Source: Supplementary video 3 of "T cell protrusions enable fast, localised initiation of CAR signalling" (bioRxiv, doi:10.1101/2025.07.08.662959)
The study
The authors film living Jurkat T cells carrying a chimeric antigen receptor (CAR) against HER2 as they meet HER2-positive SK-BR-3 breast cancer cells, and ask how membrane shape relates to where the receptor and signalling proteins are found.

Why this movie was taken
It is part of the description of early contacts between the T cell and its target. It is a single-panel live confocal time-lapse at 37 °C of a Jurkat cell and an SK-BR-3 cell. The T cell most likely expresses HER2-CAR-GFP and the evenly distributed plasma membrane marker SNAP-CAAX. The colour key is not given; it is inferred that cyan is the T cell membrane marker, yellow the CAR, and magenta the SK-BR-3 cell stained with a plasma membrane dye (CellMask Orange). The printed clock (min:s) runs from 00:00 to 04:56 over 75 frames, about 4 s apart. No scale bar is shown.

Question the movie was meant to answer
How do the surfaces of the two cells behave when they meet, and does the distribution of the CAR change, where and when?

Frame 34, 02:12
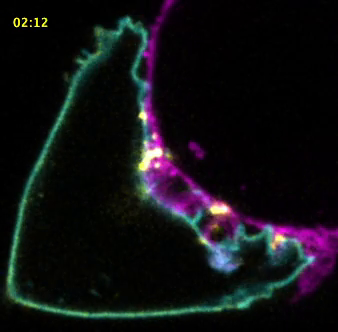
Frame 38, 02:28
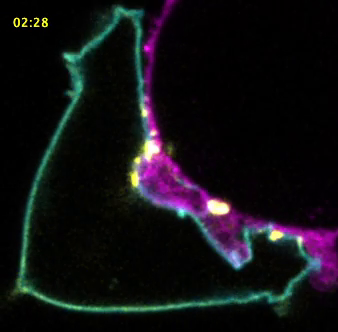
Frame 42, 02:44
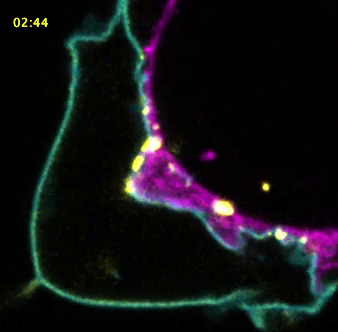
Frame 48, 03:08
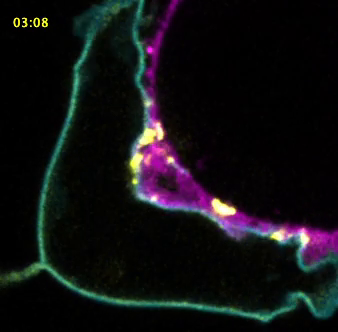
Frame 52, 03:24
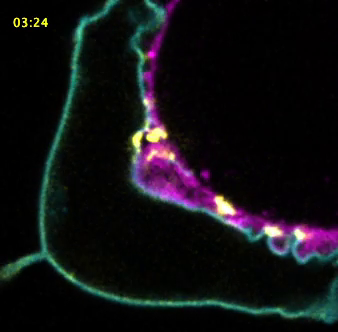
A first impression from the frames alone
A long-lived contact zone packed with target membrane does not capture CAR. Seen: target dye fills the pocket and lies against or overlaps the T cell marker for more than two minutes, yet CAR on the floor stays near the free-membrane level. CAR-rich sites only a short distance away stay intense. Delays at other contacts were about 16-20 s, so slow capture alone is a poor explanation here. Inference: HER2 may be sparse on these protrusions or already internalised, a glycocalyx gap may be too wide, or neighbouring clusters may have drained the local CAR.

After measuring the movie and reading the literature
A broad T cell contact without receptor clustering
In one CAR T cell, one stretch of surface lay against folded cancer-cell membrane for about two and a half minutes without gathering its receptor on average, although receptor-rich patches sat a micrometre or two away; why is untested.

The tests that would decide why this contact gathers no receptor cannot be run here: HER2 is unlabelled, spacing below about 100 nm is unresolved, and there is one plane. What follows is one cell and one pocket.

When this CAR T cell meets the cancer cell, it closes around a pocket that fills with target membrane folds. The reader reported that the pocket floor gathers no receptor although it lies against target dye. On average that holds: the floor's CAR-to-marker ratio is 0.80-0.97 of free membrane in four time windows, while the left wall of the same pocket reaches four times free. It is not perfectly uniform: single frames reach 1.1 and small spots are brighter. Crosstalk and dye transfer are negligible. But in frames 30-35 the dye still lies 410-565 nm from the marker edge. Only from frame 36-40 does the offset approach that modelled for touching membranes, with a possible gap of 0-100 nm, for about two and a half minutes. The wedge sector becomes CAR-rich from frame 49.

The left wall is the best internal comparison. Its ratio to free membrane fell from 3.1 to 0.85 in frames 48-52, as the patch edge moved towards the upper node. Regional CAR was roughly kept at first and 25% lower by frame 66. Target dye stayed beside it, though not provably in close contact.

The cause is untested. I favour, at 0.45, that visible contact is not molecular contact. The paper's averages agree: main-body contacts gather CAR late and exclude CD45 poorly, and in one CD45 movie CAR-poor contacts keep CD45 near free level. Against it, the CAR-rich left wall has as large an optical offset as the floor, the wedge was CAR-poor at a smaller offset, and the upper contact is mildly CAR-rich at a larger one. The CD45 dip at CAR-rich sites is no clearer than that of an inert marker. Drainage by neighbouring clusters, or target folds without HER2, remain open; falling CAR on free membrane fits drainage or bleaching.

Supplementary Fig 4A shows this cell, with the CAR-poor floor visible but unremarked; the EMBO J passages read do not describe it. Receptor engagement confined to small close contacts within a wider footprint is known on bilayers with a model glycocalyx (PMC10036606). What is left is one living-cell CAR example, with a similar pocket by eye in one of five other movies.

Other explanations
(a) Neighbouring clusters gather or drain CAR (0.25). FOR: left-wall patch edge moves about 14 deg towards the upper node in 8 s, regional sum kept at first; free Y/C falls 0.51 to 0.32 at constant C. AGAINST: the fall may be bleaching; floor stays near free level, so CAR is present but not held; regional sum later falls 25%. (b) HER2 absent or used up on these folds (0.15). FOR: left wall stops holding CAR with target dye beside it. AGAINST: nothing measured; HER2 is unlabelled. (c) Oblique wall or out-of-plane dye mimics contact (0.12). FOR: single plane, bright diffuse M, offset noise 15-75 nm. AGAINST: sharp C line and stable floor offset for over 2 min. (d) Colour mixing or clipping hides CAR (0.03). AGAINST: same script reads 4x on the adjacent wall; crosstalk 2 in 88.

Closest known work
Nearest opened: PMC10036606 (passages): T cells facing a model glycocalyx on bilayers engage receptor only in small (<0.5 um) microvillar close contacts that exclude CD45, within a larger footprint. Same: engagement limited to part of the visible contact. Different: TCR, artificial membrane. Left as new: a mapped CAR-poor zone between two living cells, one example. PMC13187322 (EMBO J version of the source, passages): same movie, same protrusion principle, zone not described in those passages. Not opened, search openings only: PMC12955994 (thick colorectal cancer glycocalyx delays CAR T activation), PMC12936205 (microclusters moving inward or outward at synapses). PMC12265740 is the preprint itself.

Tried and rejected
Dye transfer: free-membrane M flat. Focus or marker loss: marker normal. Contact from frame 30: rejected, offset 410-565 nm. Wedge as persistent CAR-free zone: rejected after frame 49. Offset as predictor of CAR: failed, mixed results. CD45 dip at CAR-rich sites as proof of close contact: not separable from the CAAX control. The first class script lost the wall in frames 50-68 and was replaced. In a check the free reference fails for video 3 (n 5-54) and the CAR baseline for video 1 (Y/C 0.03), so those fractions are unused.

